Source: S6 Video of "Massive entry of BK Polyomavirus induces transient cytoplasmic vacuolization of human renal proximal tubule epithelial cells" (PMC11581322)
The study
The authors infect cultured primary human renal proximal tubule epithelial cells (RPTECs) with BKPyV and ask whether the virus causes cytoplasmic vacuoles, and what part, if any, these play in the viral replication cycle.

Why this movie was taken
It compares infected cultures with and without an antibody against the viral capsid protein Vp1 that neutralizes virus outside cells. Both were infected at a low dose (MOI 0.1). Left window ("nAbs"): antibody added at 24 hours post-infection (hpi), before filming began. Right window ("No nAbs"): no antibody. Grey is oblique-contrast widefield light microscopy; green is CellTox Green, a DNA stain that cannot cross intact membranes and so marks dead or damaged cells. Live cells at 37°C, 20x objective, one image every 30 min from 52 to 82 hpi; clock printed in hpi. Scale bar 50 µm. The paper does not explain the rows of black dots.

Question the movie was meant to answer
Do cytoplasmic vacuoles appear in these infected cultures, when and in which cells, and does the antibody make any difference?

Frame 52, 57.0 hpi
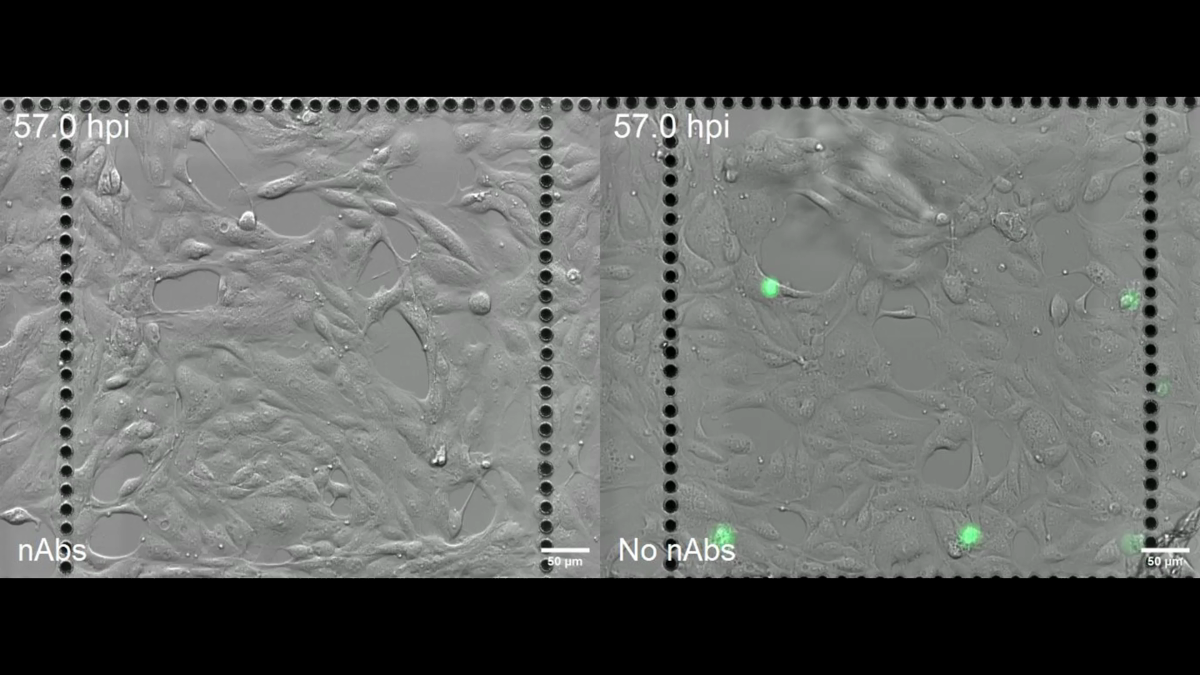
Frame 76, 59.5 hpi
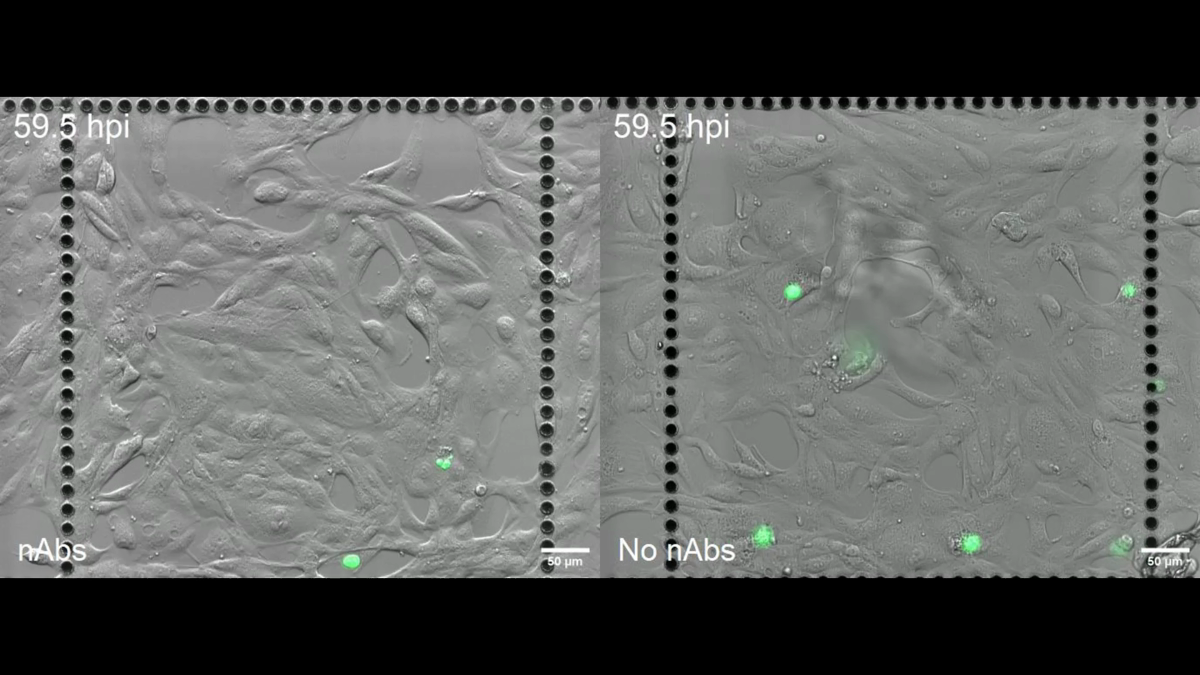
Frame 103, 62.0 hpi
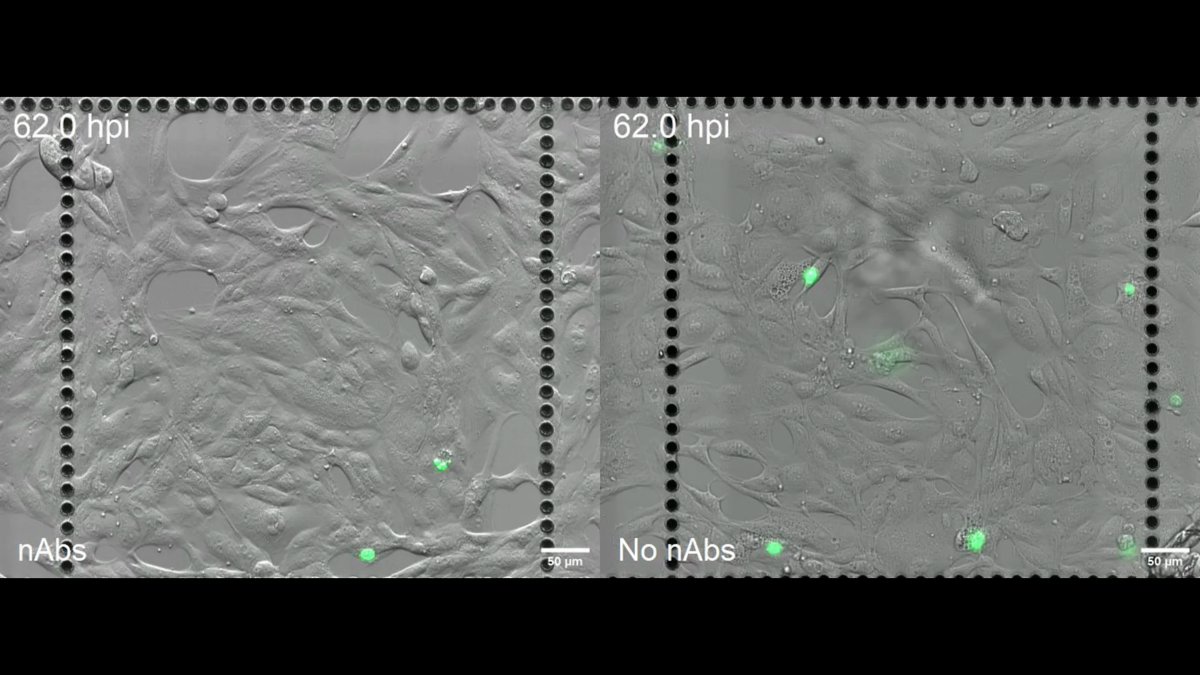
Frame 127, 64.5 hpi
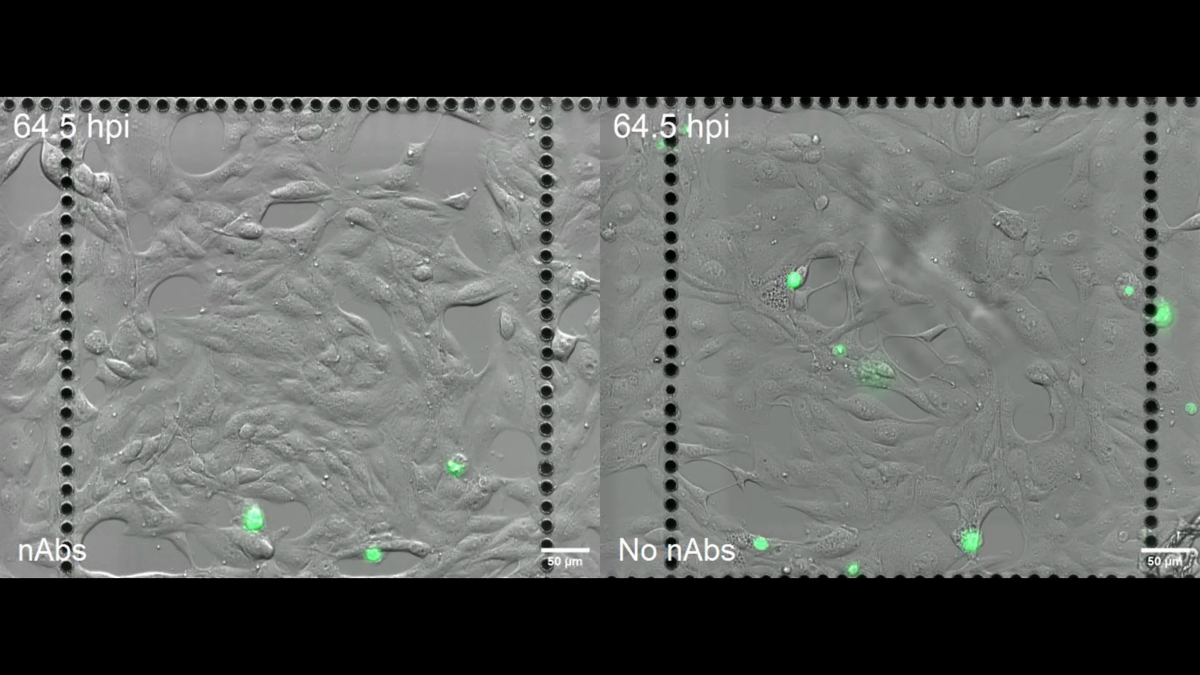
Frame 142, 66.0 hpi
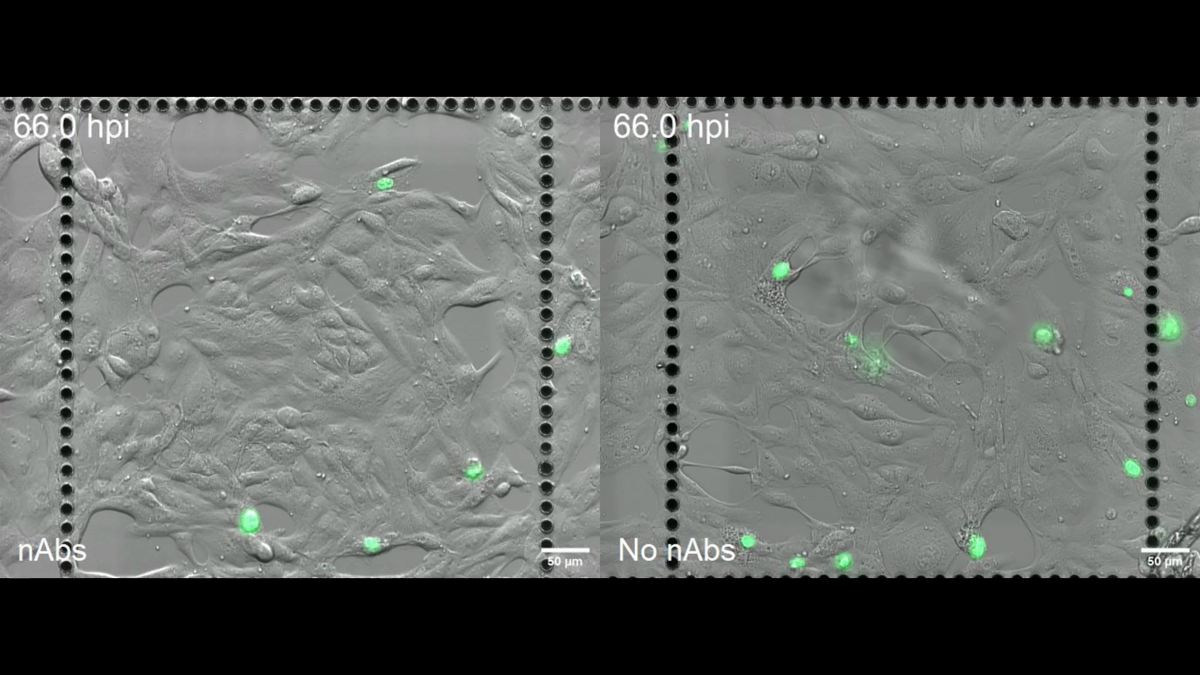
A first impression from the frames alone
Vacuolation is very short-range and sits against the corpse instead of filling neighbours all around it. Seen: crowded vesicles start in cytoplasm immediately touching one flank of a dead nucleus and remain there for many hours, while cells on other sides of the same corpse or one cell further away stay clear. Inference: freely diffusing virus should reach all neighbours, so contact delivery is worth considering: virus-laden remnants held at the contact, or corpse engulfment. From other work, injured proximal tubule cells can become phagocytic through KIM-1, so uptake of corpse material carrying virus is plausible. Debris and virus would then act together instead of being rival explanations. Ownership of the cytoplasm is uncertain at some sites.

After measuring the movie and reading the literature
Vacuoles hug dead cells, often one side first
Bubbles appear in kidney cells right beside virus-killed cells, as the paper already reports; they sit mainly on one side at 8 of 20 corpse views and on several sides at the other 12, and nothing in the movie shows that a neighbour took up the corpse.

The tests that would decide the mechanism (labelled membranes, KIM-1 or phosphatidylserine blockade, flow, corpse-free conditioned medium) cannot be run on this movie. What can be tested is where the foam lies.

Foam-rich corpses were one-sided in 8 of 20 corpse-timepoints: 6 of 12 without antibody and 2 of 8 in S4. The other 12 had foam on several sides. Against spots scattered over available cell area, 7 of 12 without antibody were more one-sided than expected, and 0 of 8 in S4. The null ignores that spots are packed inside single cells, and some corpses were counted twice. So one-sidedness is common in this window but not a rule. My earlier sector tally overstated the case against it and is withdrawn.

At the lower edge, a corpse stained by 53.2 hpi gains a bubbly knob of uncertain ownership from about 55.6 hpi and clear vacuoles from about 61-64 hpi, lasting to about 76. Foam is dense beside the corpse and near background beyond about 20 µm. Much of its clear side is open gap or hidden by the image edge. At the lower right, foam follows an elongated neighbour from about 67.6 hpi while other sides stay clear; this holds up against the null.

Two followed events go the other way. A death at about 78.4 hpi is followed within about 2-3 h by foam in cells on both sides, reaching 86 px in one cell. In S4, foam below one corpse at 84-88 hpi surrounds it by 96 hpi.

I infer dense local virus, perhaps clinging to the corpse, taken up by the nearest susceptible cells. Unequal neighbours would explain one-sided cases, but that is untested. Engulfment is neither shown nor excluded: neither named corpse nucleus is seen inside a foamy cell (2 of 2), while antibody also neutralizes vesicle-borne BKPyV. For SV40, conditioned medium alone causes vacuoles within 4 h. With antibody 0 of 16 corpse-timepoints were foam-rich, though the detector misses visible foam in S3 and may undercount.

The source paper already reports vacuolization of directly adjacent cells hours after lysis and proposes virus retention on lysed cells (Figs 1, 2, 9, 10, S6, S9). S8 Fig could not be opened. Only the one-sided count is left as new, and it carries no mechanism. Low interest.

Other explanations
1. Virus-laden remnants held at a contact, distinct from free virus. For: tight range, one-sided foam at 8 of 20, corpse and foam together over 10 h at the lower site. Against: 12 of 20 several-sided; foam out to 86 px in one cell. About 0.35 as a contributor; overlaps the paper's retention idea, not exclusive of the best explanation.

2. Corpse engulfment (KIM-1 or phosphatidylserine). Needed tests (membrane label, blockade, medium flow, corpse-free conditioned medium) cannot be run on this movie. For: one-sidedness; epithelial engulfment is established. Against: at both named corpses (2 of 2) the nucleus stays beside, not inside, the foamy cell. Antibody block does not exclude it. About 0.1.

3. Blebs of the dying cell, not vacuoles of a neighbour: about 0.5 for the lower-site knob at 55-61 hpi, about 0.1 for the later foam network.

4. Clumping: spots sit inside one cell, so one foamy neighbour looks one-sided by itself. The null did not model cells. Very likely contributes to the low p values (about 0.8).

5. Masking by green, dots or frame edge: exaggerates one-sidedness at the lower site; does not create the foam.

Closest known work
Nearest: PMC11581322 (source; passages and figures opened). Same: post-lysis vacuolization of directly adjacent cells, and virus retained on the corpse. Left as new: only the descriptive count that foam is one-sided at 8 of 20 corpse-timepoints; no mechanism.

PMC4807364 (opened): SV40 vacuoles from released progeny; conditioned medium gives vacuoles within 4 h, blocked by neutralizing serum. Free virus suffices there; different virus, cell and receptor.

PMC7158717 (opened): BKPyV also spreads in extracellular vesicles, equally neutralized, after attachment. So antibody block does not exclude membrane-borne delivery. No vacuoles in passages read.

PMC6695441 (not opened; abstract opening): many normal tissue cell lines can phagocytose; no virus.

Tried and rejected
My own sector tally (14 of 16 with 3 or more sectors) was dropped, since adjoining sectors can be one flank; the half-circle test with an available-cell-area null replaced it and moved part of the result towards the first reader. A fixed spot threshold was dropped because window contrast differs (sd 5.7 v 3.9). The scaled detector fails its positive control in S3 (0 of 15 foam-rich despite visible foam), so S3 is not used as a negative, and the antibody-side zero (0 of 16) may undercount; it works in S4. The detector also scored a mock corpse ring at 5.9 per 1000 px at 72 hpi (one corpse, 8 spots), so small counts near a corpse are not foam. The lower-site early knob was not counted as certain vacuoles. Frames after about 304 are a held image then black. Five literature searches returned no paper showing corpse uptake driving polyomavirus vacuoles.

